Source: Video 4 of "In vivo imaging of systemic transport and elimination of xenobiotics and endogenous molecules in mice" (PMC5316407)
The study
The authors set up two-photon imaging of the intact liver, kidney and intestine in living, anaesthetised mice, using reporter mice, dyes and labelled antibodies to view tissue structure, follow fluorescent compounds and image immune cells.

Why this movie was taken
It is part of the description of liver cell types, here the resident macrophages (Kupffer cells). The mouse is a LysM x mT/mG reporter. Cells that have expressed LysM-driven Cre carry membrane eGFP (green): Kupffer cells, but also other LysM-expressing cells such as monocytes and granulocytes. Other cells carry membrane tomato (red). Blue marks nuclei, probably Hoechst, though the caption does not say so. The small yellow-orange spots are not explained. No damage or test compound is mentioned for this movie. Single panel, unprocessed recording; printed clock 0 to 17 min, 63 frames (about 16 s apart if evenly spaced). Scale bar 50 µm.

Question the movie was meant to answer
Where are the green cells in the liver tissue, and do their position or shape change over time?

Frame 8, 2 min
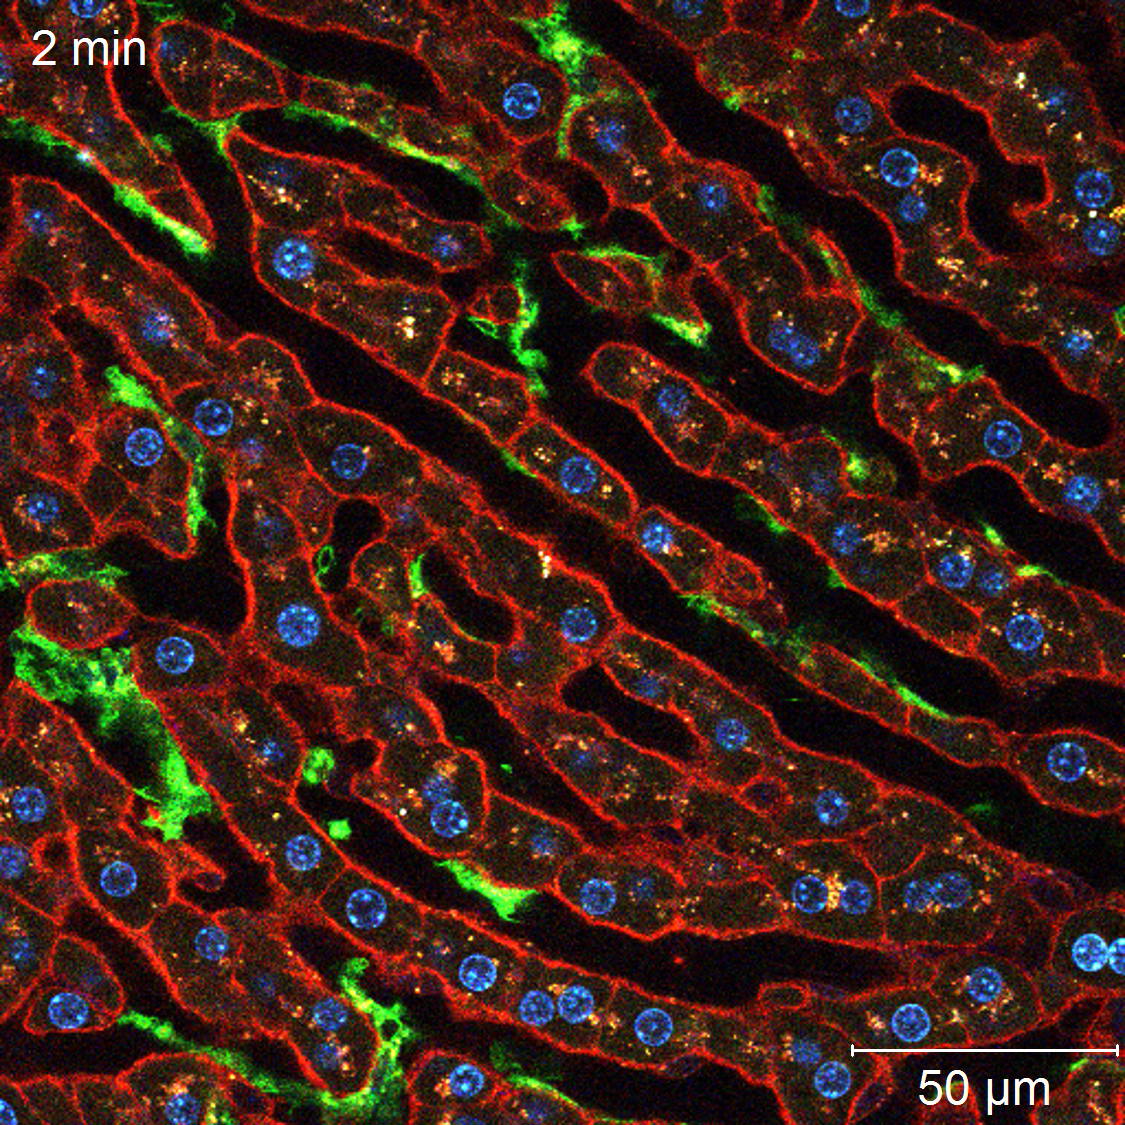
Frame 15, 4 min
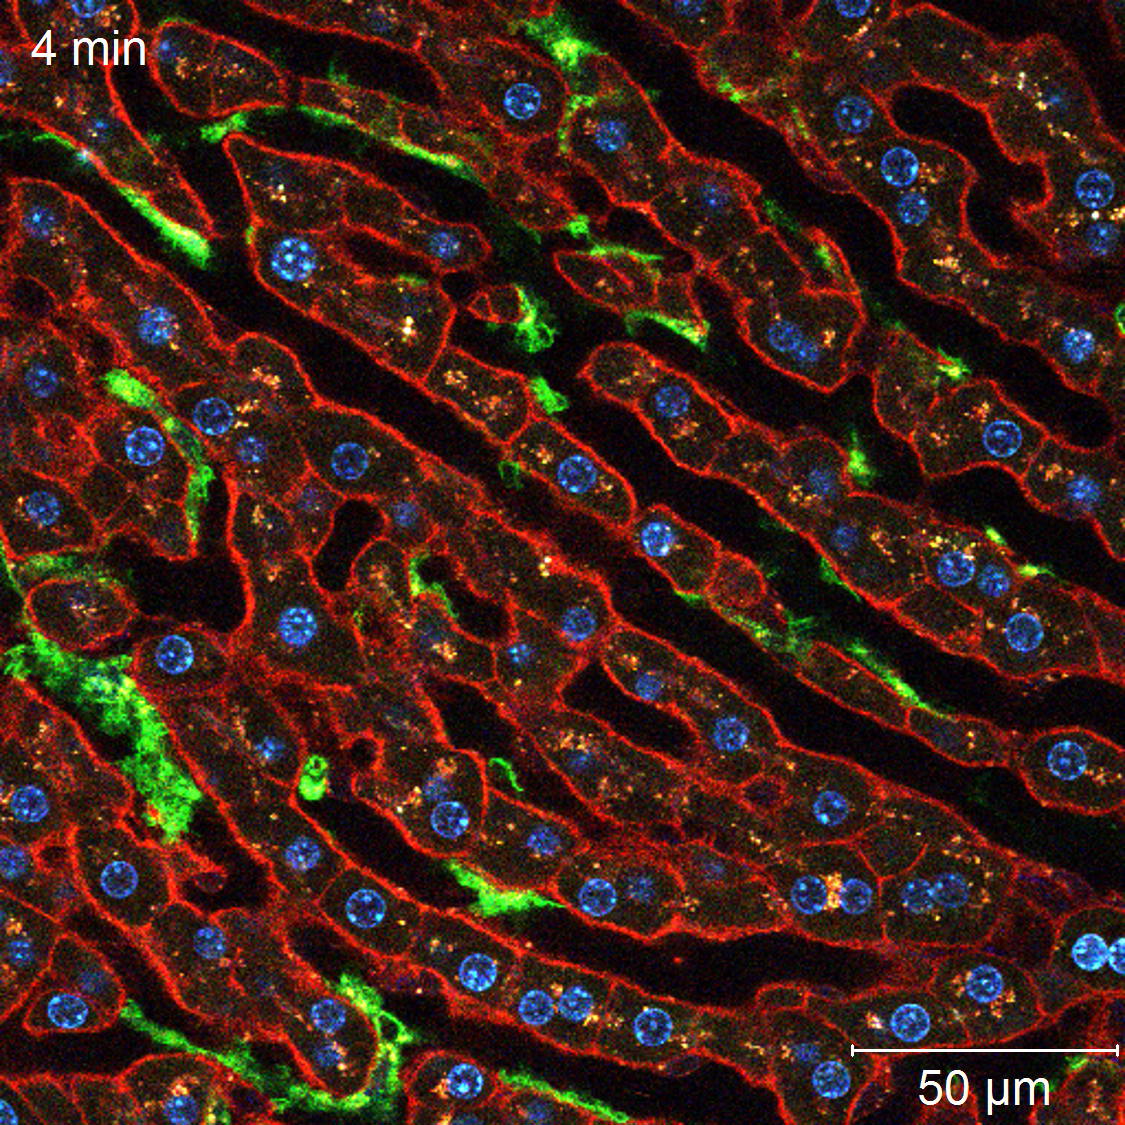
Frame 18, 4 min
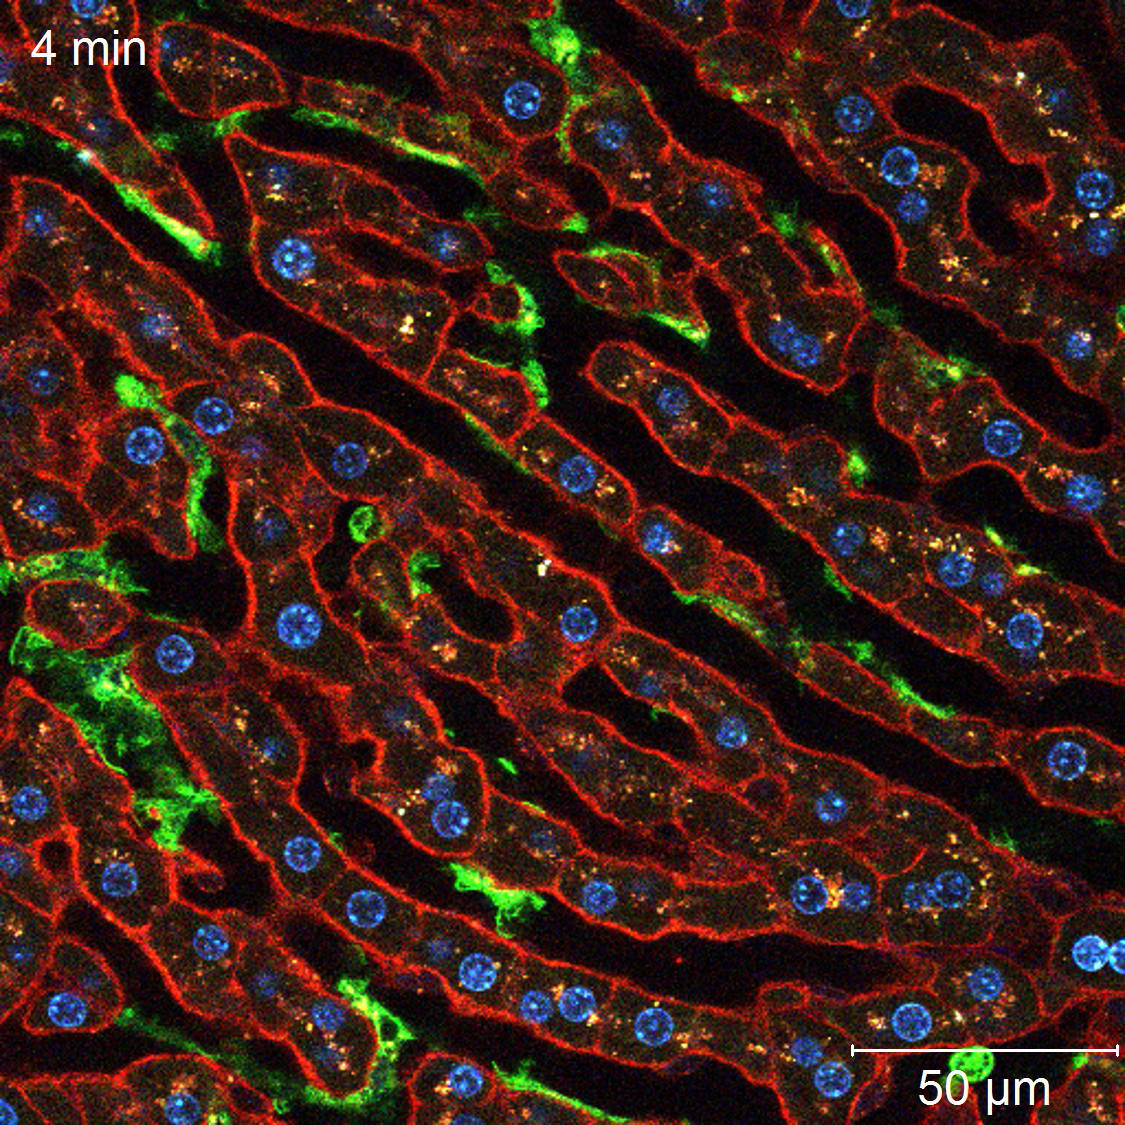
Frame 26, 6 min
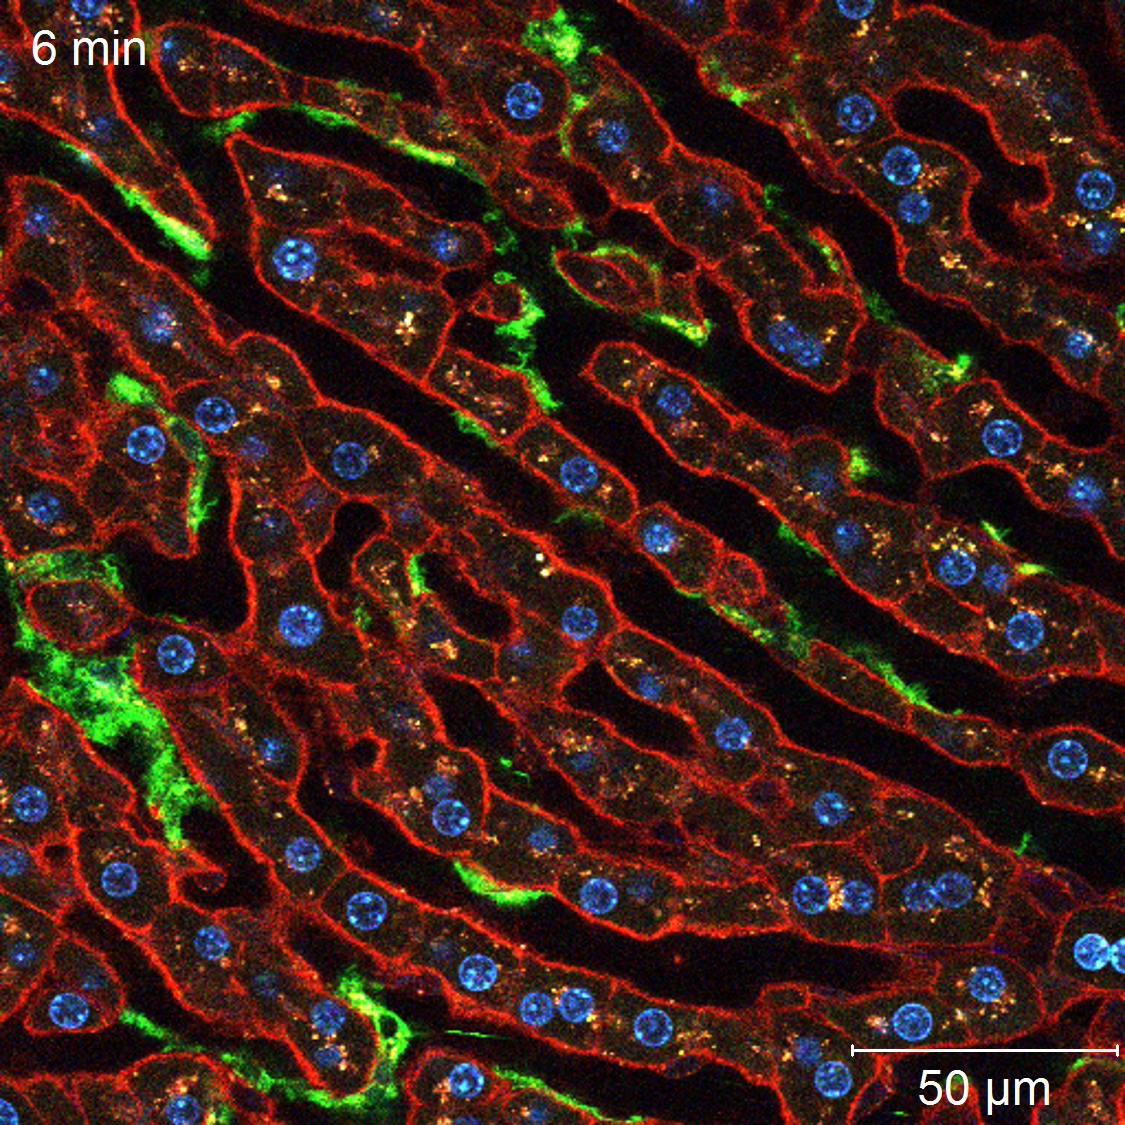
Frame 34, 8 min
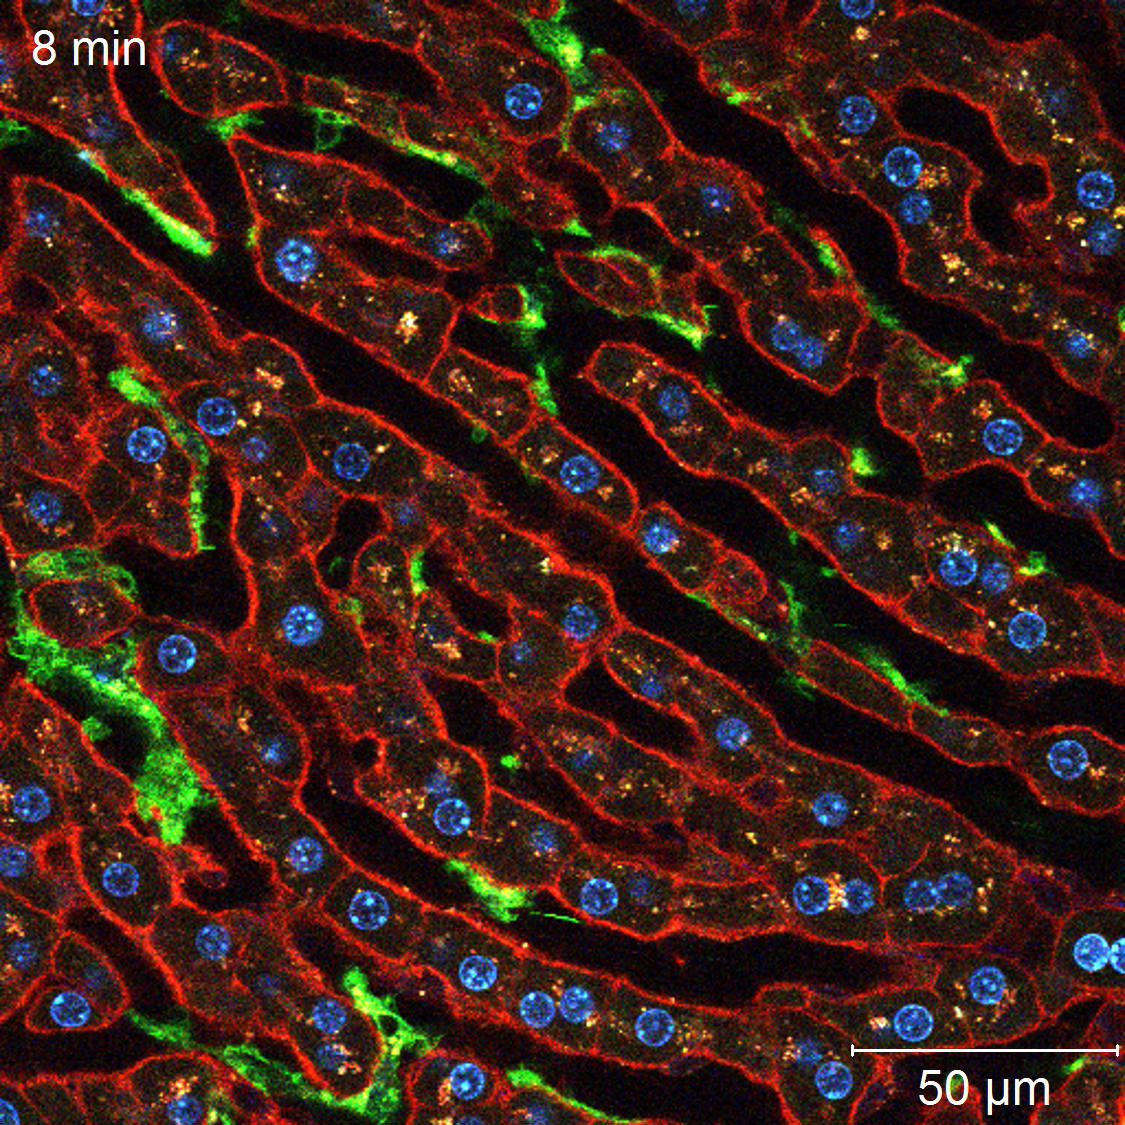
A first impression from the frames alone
One wall site shows eGFP again and again, so several 'visiting cells' may be one anchored, mostly out-of-plane Kupffer cell. Frames show: the small body about 4 µm across at frames 6-8, a hollow ring at frame 27, the 'lodged leukocyte' near frames 45-46, and a small wall-attached patch or loop in frames 52-63 all lie at nearly the same place relative to the same nucleus, within a few micrometres by eye. The notes treated the first and third as separate arriving cells. Inference: either a hidden Kupffer cell pushes knobs and cups into the plane here, or its exposed surface is a place where passing leukocytes stop. The first reading lowers the count of leukocyte stops; the second marks a local adhesive site. The body at 45-46, about 8 µm across with dark pockets, still looks most like a leukocyte.

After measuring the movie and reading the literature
Fleeting green blobs share one anchored wall spot
In a living mouse liver, most of the green shapes that keep appearing at one spot on a blood-channel wall are probably one fixed macrophage lying mostly out of view, whose thin moving folds enter and leave the imaged plane.

Kupffer cells are macrophages fixed to the liver's blood channels. In a single optical plane, one lying mostly above or below shows only where its membrane crosses the plane, and can look like several separate visitors. The tests that would settle this, a z-stack and cell markers, do not exist for this movie, so cell identity and the hidden body are inferred.

What is seen: after registration on the adjoining nucleus, one 5 µm stretch of wall is green in 47 of 63 frames, against 0 of 63 in a stretch about 12 µm further along. Six of six separate runs centre between 8.0 and 12.1 µm along the wall. The recurrence is therefore real, in one site of one movie. Details change: green is present from frame 1, and the pocketed body begins at frame 44 and is about 6.5 µm across.

What it probably is: one anchored cell with active ruffles. The shapes pass through hook, ring, basket and stub, and the 44-46 body joins the same wall point, where a patch remains at 47. Two of two comparison cells, chosen by eye, do alike: a small fixed spot swells into a pocketed basket in frames 30-32 and shrinks back, and a visible anchored cell makes rings and loops. I give 80% for the recurring thin patch and 65% for the 44-46 body, weakening but not excluding the leukocyte reading. The solid bright body of frames 5-8 arrives from upstream and vanishes by frame 9; it is an even bet for a true visitor.

What speaks against a simple 'pushing into the plane': site signal follows focus in both parts of the movie (Spearman 0.67 and 0.58), so the 30-39 gap and the long late presence may be drift. Abrupt steps at nearly constant focus, for example frames 26 to 27, are not explained by drift. Brightness does not separate ruffles from round cells. The other LysM movie is compatible but no independent repeat.

A tomato-positive ring beside the site in two episodes could be a held blood cell; this is an untested lead.

The paper already says of this movie that Kupffer cells stay put while their protrusions move; Figs 2, 3 and 10 show no still of it. Later work agrees. What remains is a counting caution: some apparent stops here need not be separate cells.

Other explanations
1) Frames 5-8 are a visiting leukocyte, fragment or bleb: about 50%. For: first seen upstream at frame 5, solid, median green 189-234 in frames 6-8, gone at 9. Against: green tail at the wall in 6-7 and a loop at the same place in 9-13. 2) Frames 44-46 are a leukocyte touching the anchored cell: about 35%. For: 6 µm body with dark pockets shifting about 5 µm while a tomato-positive ring shifts beside it. Against: join to the wall point and the basket seen at the comparison spot, though a leukocyte touching that spot too is not excluded. 3) Adhesive endothelial site with only independent visitors: about 10%. The continuous thin patch in 43-63 argues against. 4) Focus drift alone over a static cell: explains slow visibility and perhaps the 30-39 gap, but not the abrupt steps: about 5% as the whole account. 5) Noise or registration error: under 2%.

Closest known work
PMC5316407 (opened) is nearest: it reports stationary bodies with dynamic protrusions in this very movie. PMC9525399 (opened): control Kupffer cells, including in LysM mice, have static bodies and highly active luminal protrusions that capture aggregates up to about 5 µm. PMC7527534 (opened): review; lamellipodium-like protrusions scan back and forth, and part of the cell body may lie outside the vessel. Same: anchored cell, moving protrusions. Left as new: only the local caution that one mostly hidden cell can be counted as several visitors.

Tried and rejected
Sideways drift as cause: at most 6 px, corrected. Hoechst to tell leukocytes: no clear nuclear blue even in the compact cell (27-33). Brightness as discriminator: ranges overlap. Rarity: not rare; about 15% of 310 lumen tiles are green more often than this site. Earlier five-run placement test dropped frame 40; repeated with all six runs. 'Focus matters only after frame 40' was rejected: it correlates in frames 1-39 too.

